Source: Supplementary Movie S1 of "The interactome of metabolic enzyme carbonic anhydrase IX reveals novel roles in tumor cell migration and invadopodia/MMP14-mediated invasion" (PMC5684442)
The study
CAIX is a cell-surface, pH-regulating enzyme induced by low oxygen. The authors look for proteins near CAIX in breast cancer cells and test whether CAIX has a part in cell migration and invasion.

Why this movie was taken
It is one of a pair from a scratch wound assay on human MDA-MB-231 breast cancer cells that constantly express CAIX fused to the biotin ligase BirA* (MDA-MB-231-CAIX-BirA*), grown in normal oxygen. The assay compares vehicle (DMSO) with U-104, a small-molecule inhibitor of CAIX activity. The caption does not say which treatment this file shows; from the file order it is probably the vehicle control, but this is unsure. A monolayer treated with mitomycin C to stop proliferation was scratched with a pin tool. Bright-field images, 10x objective, no fluorescent markers, single panel. One image every 2 h for 24 h; clock printed. Scale bar 300 µm; field 1.43 x 1.97 mm.

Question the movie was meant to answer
What do the cells at the wound edges and the cell-free area do over 24 h under this treatment?

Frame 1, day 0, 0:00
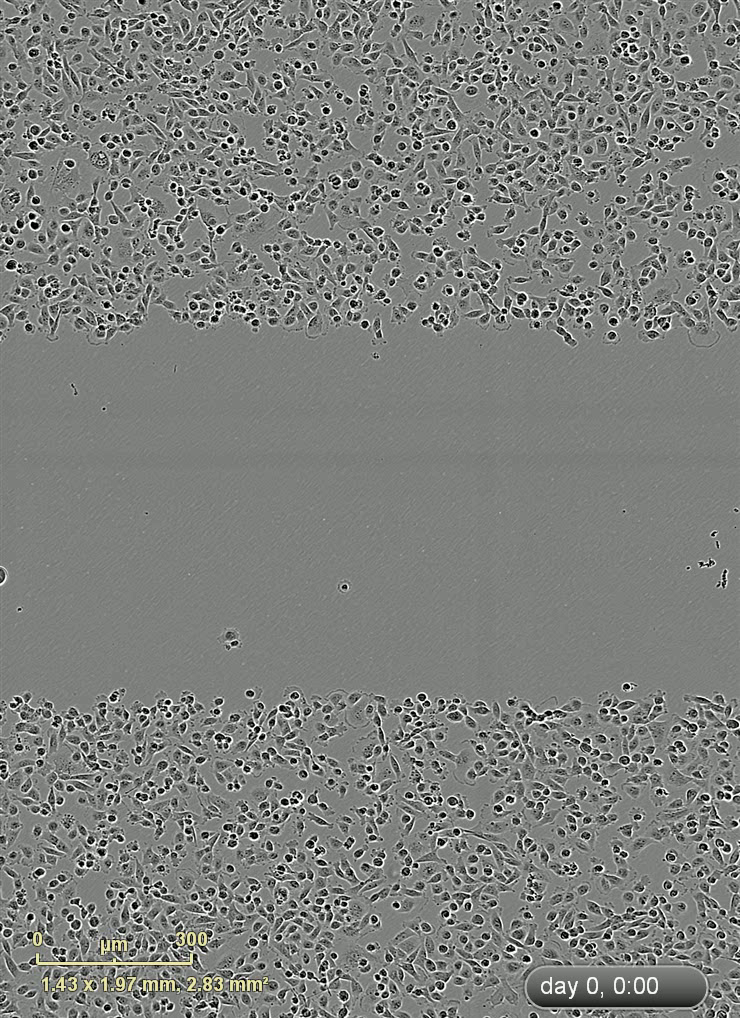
MDA-MB-231 cells are mesenchymal-like, triple-negative breast cancer cells that are known to lack strong E-cadherin junctions, so they usually migrate as loosely associated individuals rather than as a sealed sheet. Each cell advances by actin-driven protrusion, integrin adhesion to the substrate and actomyosin contraction at the rear. CAIX speeds the hydration of CO2 to bicarbonate and protons at the outer cell surface. Working with bicarbonate importers, it is thought to keep the cytosol alkaline and the pericellular space acidic, which can favour protrusion and adhesion turnover. These cells express CAIX-BirA* constantly, so the enzyme is present without hypoxia. With division blocked by mitomycin C, any closure should come mainly from migration and spreading; whether CAIX activity is inhibited here is not stated.

The wound is fresh: two fairly straight fronts face each other across roughly 700 µm of bare substrate holding only a few stray cells and fragments. Behind the fronts, spindle-shaped and flat cells mix with many rounded, refractile ones, and gaps between them fit weak cell–cell cohesion. The rounded cells are probably loosely attached, stressed or arrested. A few edge cells already have thin, broad lamellae facing the gap, but no organised advance can be judged from one frame.

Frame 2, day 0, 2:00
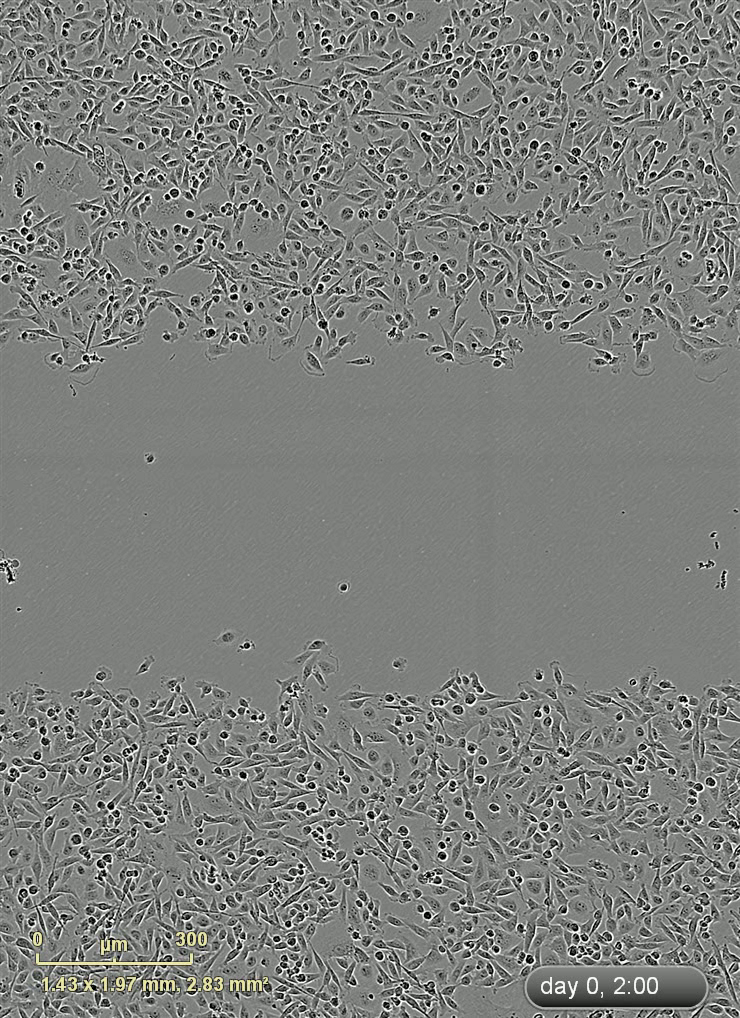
The monolayer is recovering its adhesion and polarity, and the first edge cells are starting to move into the wound. Deep in the sheet as well as at the margins, many cells that were rounded have flattened into spindles, so this is not only a response to free space. Integrins are probably re-engaging the substrate and actin is rebuilding protrusions after the disturbance of scratching, washing or cooling. The earlier note leaned too far towards lasting stress or arrest: much of the rounding was reversible, although some cells remain round.

Both fronts have become ragged, advancing mostly by a few tens of micrometres, with some cells reaching about 100 µm ahead of the lower edge. Leaders carry broad lamellae facing the gap, and a few stand alone or in a small loose group, which fits weakly cohesive migration. Some of this early gain is probably spreading rather than translocation. A lone cell in the gap has also spread, while another stays round and in place.

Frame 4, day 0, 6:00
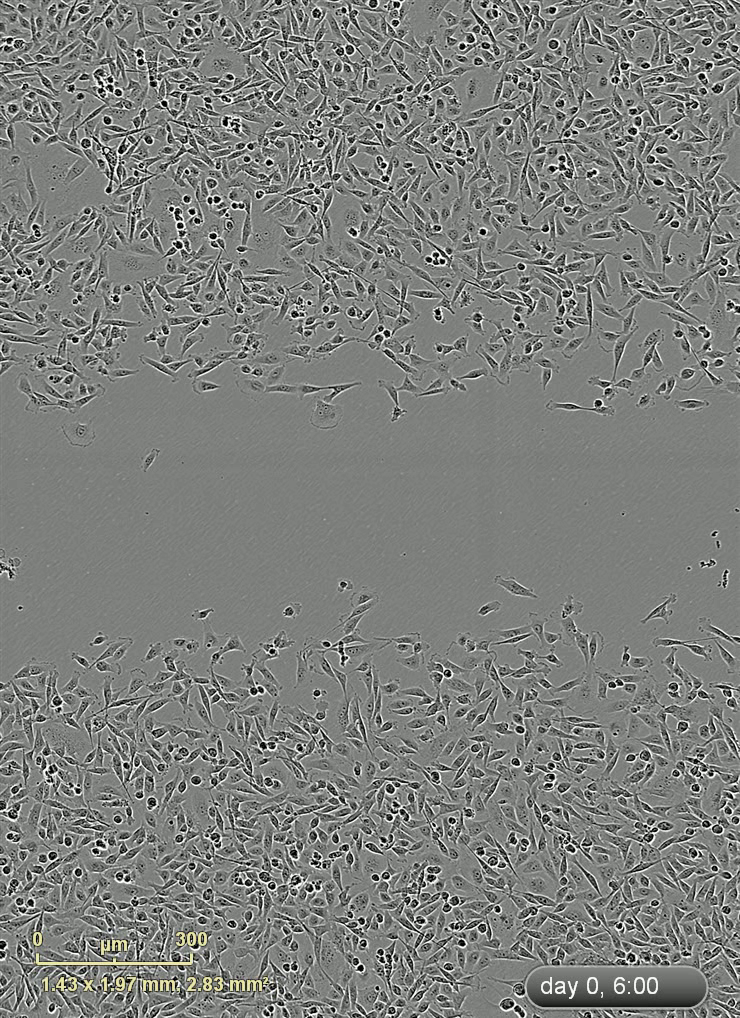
The front cells have moved from early spreading into sustained migration, so cell bodies, not just lamellae, now occupy former wound area. Over four hours the upper margin advanced by roughly 65–75 µm and the lower one by roughly 85–90 µm, with progress visible in each half of the interval. One broad-lamella leader at the upper margin appears to have moved over 100 µm, probably by Rac- and Arp2/3-driven protrusion with adhesion turnover.

The lower front is also the more scattered, with single cells well ahead. Behind both fronts, the first rows have thinned and gaps have opened: cells are redistributing into free space rather than being pushed as a sheet. Some upper-edge cells lie parallel to the wound, so directional guidance is loose.

The isolated round cell nearer the upper front has now elongated almost in place. It was absent from that spot at 0:00, so it probably settled from the medium and was still attaching: a few cells in the gap need not have come from either front. Clusters of round cells persist deep in the monolayer. This motility alone cannot reveal whether CAIX is active or inhibited.

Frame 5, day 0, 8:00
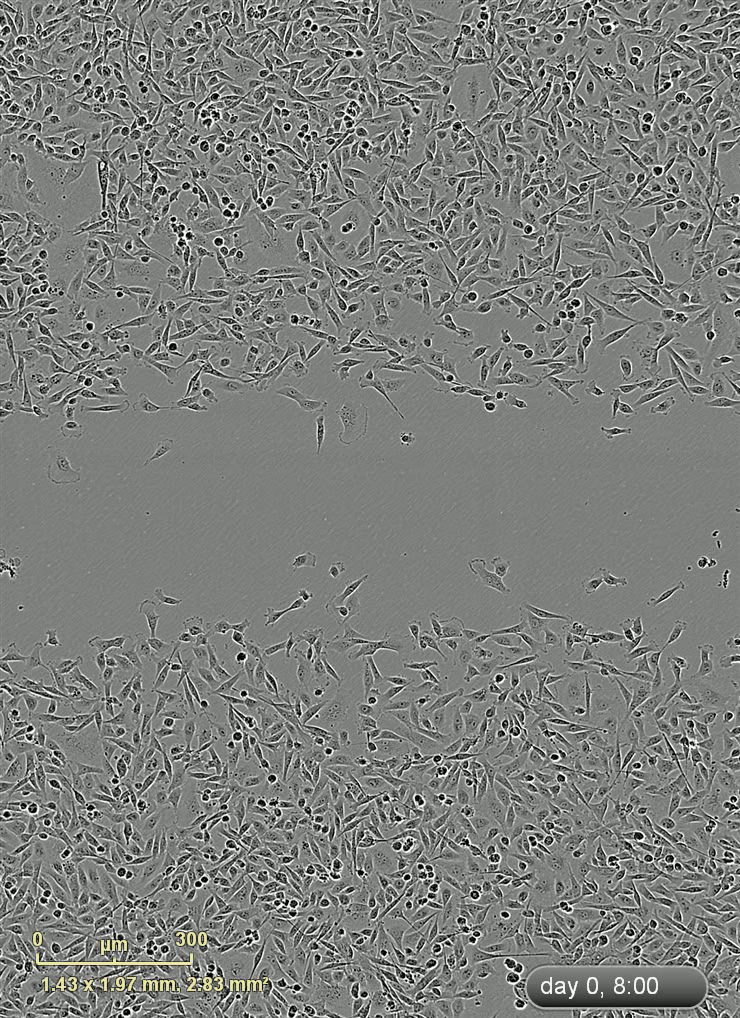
The cells keep filling the wound at a roughly steady pace, although their leading rows gained only about 20–30 µm on each side in two hours, less than before, leaving roughly 400–450 µm between them. Following rows fill in behind the scouts, so cells now cover about 26% of the original gap, up from about 19%. At the lower front, several edge cells have a fan-shaped lamella facing the gap and a narrow rear, the polarity expected when Rac-driven actin assembly at the front is coupled to myosin contraction behind. Many followers have their long axes toward the wound, while spaces between them stay open, so traction is probably generated cell by cell.

Direction still varies. One broad, flat cell ahead of the upper margin moved about 70 µm, mostly into the gap, whereas another drifted largely along the wound. The lone spindle cell nearby moved only about 30 µm, so free space alone does not ensure fast travel. A very large, flat cell within the lower sheet also stayed nearly in place; it may be polyploid, though mitomycin-induced enlargement is possible.

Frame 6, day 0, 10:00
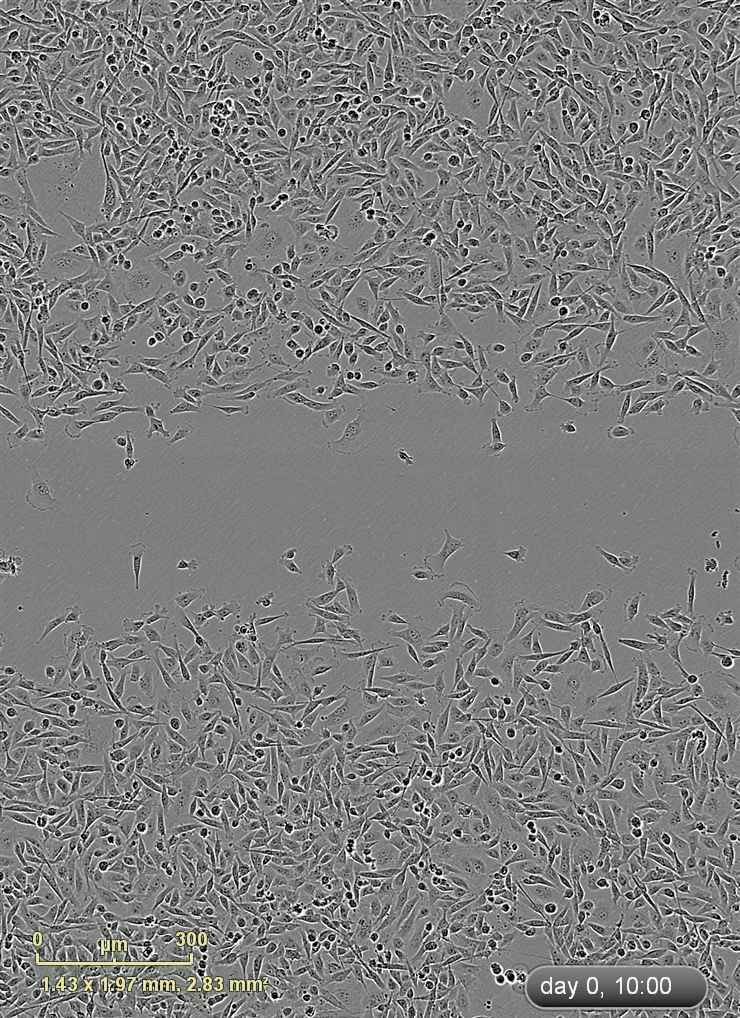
The cells keep closing the wound as individually steered migrants, but the two sides are now uneven. The lower front gained roughly 30–50 µm, whereas the upper front gained less along much of its length, leaving about 350–400 µm between the main margins. Several cells at the lower edge have wide lamellae facing the gap. One is a crescent, probably the broad-lamella cell seen earlier and now about 60 µm further on, the shape expected when branched-actin assembly at the front outpaces rear contraction. The loose spaces behind it suggest that it is not pulling a tightly joined row.

Persistence varies among the cells ahead of the upper front. The broad, flat cell furthest out moved about 65 µm, diagonally, while a spindle-shaped one apparently drifted back toward the sheet, which argues against a strong, shared directional cue. Followers may instead gain direction from crowding behind them, through contact inhibition of locomotion, though these frames cannot test that.

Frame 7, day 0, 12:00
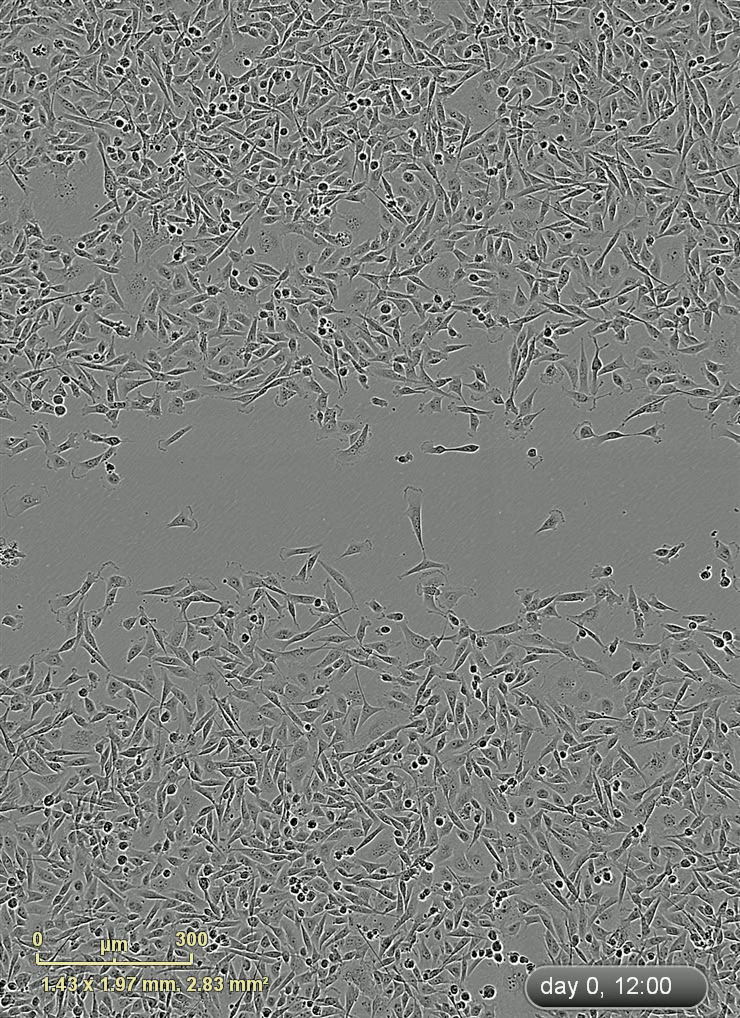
The cells continue to close the wound, and the lower front still leads: its main margin gained about 30–45 µm, more in places, while much of the upper one gained less than 10 µm, leaving roughly 300–370 µm between them. Scouts from opposite sides now come within about 100 µm of each other, but most of the gap is still empty.

One scout from the lower side, probably the broad cell seen ahead of that edge at 10:00, is now stretched to about 130 µm, with a wide front facing the gap and a thin tail ending near another cell. Its front has probably advanced faster than its rear adhesions could release, the step that needs RhoA–myosin contraction and integrin turnover. Another lone cell apparently moved about 90 µm obliquely into the gap.

Ahead of the upper front, two cells lie parallel to the wound, joined end to end by a thin strand; they are probably the touching pair seen nearby at 10:00, pulled apart until only a tether remains, although a late division bridge could look alike. The broad, flat cell further along changed shape but barely advanced. Competing or stalled protrusions could explain this slower side, though local differences in density or attachment are equally possible.

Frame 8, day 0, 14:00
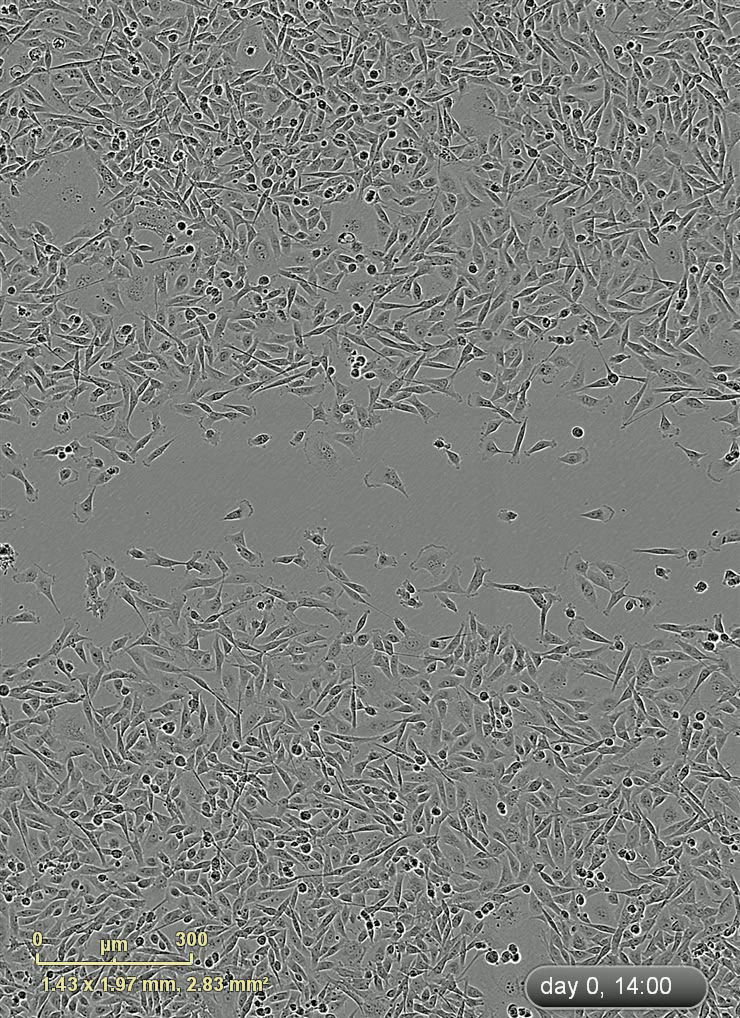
The cells keep invading the gap mostly as detached individuals: scouts multiply while the densely packed rows gain only about 10–30 µm on each side. Filling is becoming uneven along the wound: toward one side cells cover about half of the original gap and the fronts are roughly 150–250 µm apart, whereas toward the other they cover about 40% and stay roughly 260–310 µm apart. The upper side now shows more single, lamella-bearing cells ahead of its edge, so its slow margin does not mean its cells are immobile.

The stretched scout has apparently completed a migration cycle. It probably became the fan-shaped cell now near the upper scouts, shortened from about 130 to 80–90 µm, with its rear drawn in by roughly 100 µm. That fits delayed adhesion release followed by myosin-driven retraction.

Near the upper edge, a three-cell chain seems to have come apart into separate cells, consistent with weak junctions. A round, refractile cell lies where one end was; it may be detaching, dying or entering mitosis despite mitomycin C. Two other lone cells probably travelled about 100 µm mainly along the wound, so speed does not guarantee closure.

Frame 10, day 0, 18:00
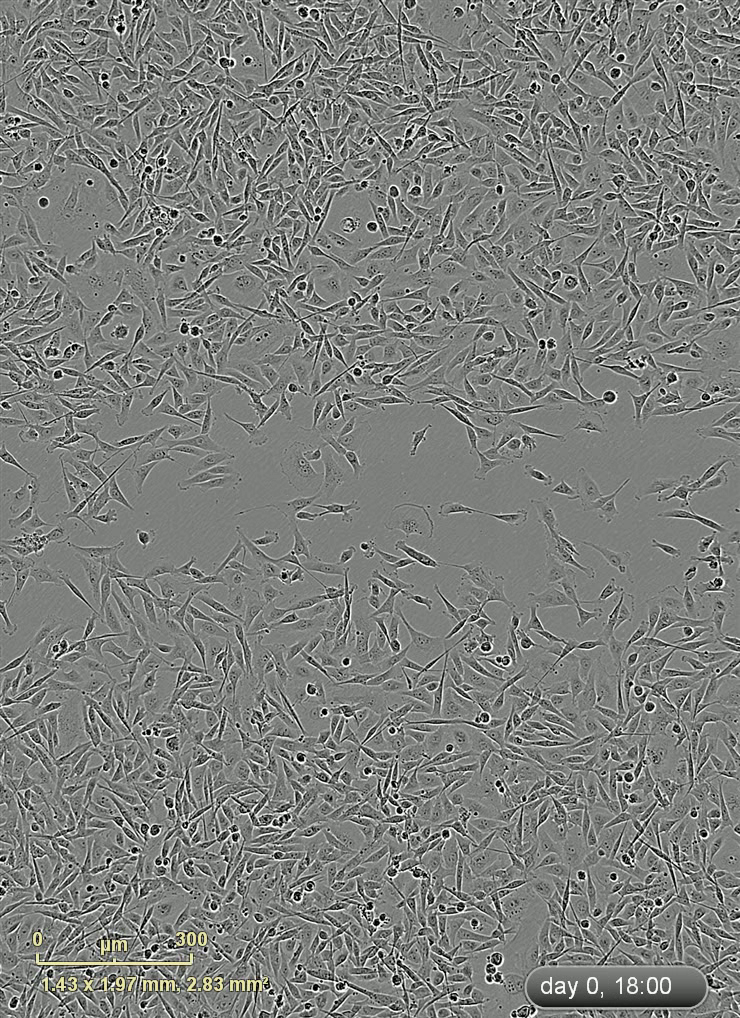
Cells from the two fronts are now meeting: along one side of the wound, loose strings of cells nearly or fully bridge the gap. They seem to arrive as individuals and leave open spaces, so this is interleaving rather than sealing. Elsewhere the densely packed upper margin has hardly moved and the packed rows remain roughly 250–330 µm apart, yet infiltrating cells already cover about half of the ground between the original edges there. Closure therefore depends on local scouting, not a uniform front speed.

The broad crescent-shaped scout from the lower side, probably the same cell throughout, moved about 80 µm in these four hours and kept its wide lamella. This persistence suggests stable Rac-driven polarity. The large flat cell ahead of the upper margin gained little ground.

Behind the lower front, many spindle cells point toward the gap with substrate showing between them, while the very large cell there stays in place. Within the upper sheet, cells crowded over an area that had looked empty but probably held a broad, thin cell with a granular centre, so this was not simple colonisation of free space; similar pale areas nearby also have a granular centre. Whether contact makes opposing cells retract cannot be judged at two-hour sampling.

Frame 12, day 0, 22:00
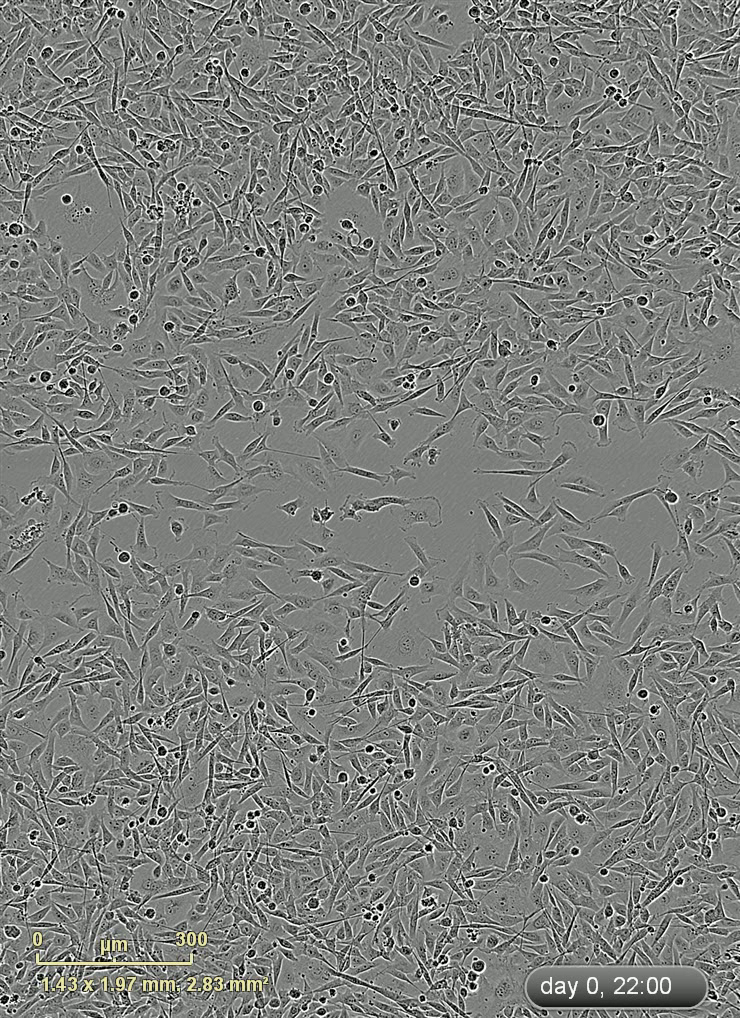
The cells are closing the wound by local infiltration. On the side that bridged first, migrants from both edges have interleaved so far that separate fronts are hard to define, with only small bare pockets left. Toward the opposite side, spindle and lamella-bearing scouts now populate the gap. Between these regions densely packed rows are still roughly 250–350 µm apart, but the cells between them have become more numerous: even in the least filled part they cover over 60% of the original gap, against about 80% on the bridged side. Closure still depends on where individuals wander.

Many cells in the former gap now lie along the wound. Contacts with opposing cells may have redirected their protrusions, but loose intrinsic steering would look similar. The probable crescent scout barely moved forward; its broad lamella now points along the wound beside an elongated neighbour. This weakens the earlier idea of stable polarity: its Rac activity probably shifted sideways.

The very large cell behind the lower front remains in place. Within the upper sheet, the pale areas that persist are probably occupied too, each by a very broad, thin cell with a granular centre, and neighbours mostly skirt them.

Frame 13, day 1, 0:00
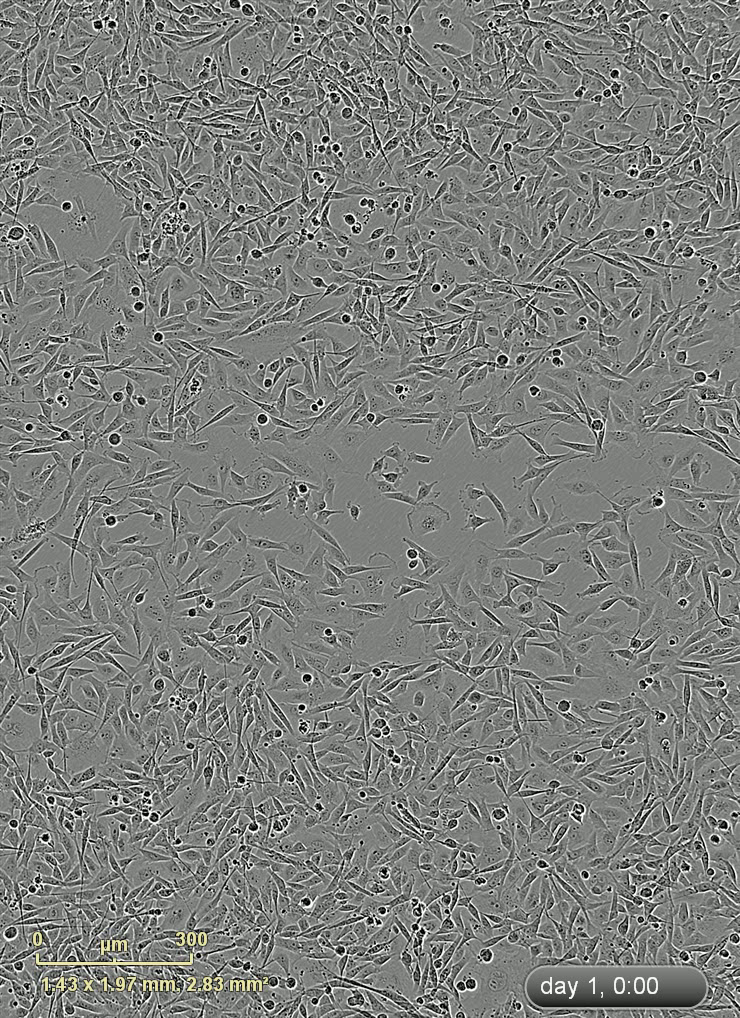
The cells end the 24 h still infiltrating the wound as individuals, without rebuilding a sealed sheet, although they now cover about 80% of the original gap. Migrants from both sides have interleaved along the side that bridged first, and toward the opposite side spindle and lamella-bearing cells now span much of the gap in loose strings. There the upper front sent cells roughly 60–90 µm past its earlier edge, so its low net gain did not reflect lost motility. Only the middle keeps sizeable bare ground, with packed margins about 200–270 µm apart and about a dozen scouts between; even there cells cover roughly 70% of the original gap.

The probable crescent scout stays nearly in place with a broad lamella. A spindle-shaped cell, perhaps the earlier neighbour, touches its rim by one tip only, which again fits weak adhesion. Just below it, two round cells of unequal size sit about 50 µm from where one lay; this could be a division that escaped mitomycin C, or chance rounding or detachment. Within the upper sheet, one broad, thin cell with a granular centre still holds its ground, while the territory of another is partly overrun.

Substantial but incomplete closure cannot identify the treatment; that needs the paired movie.

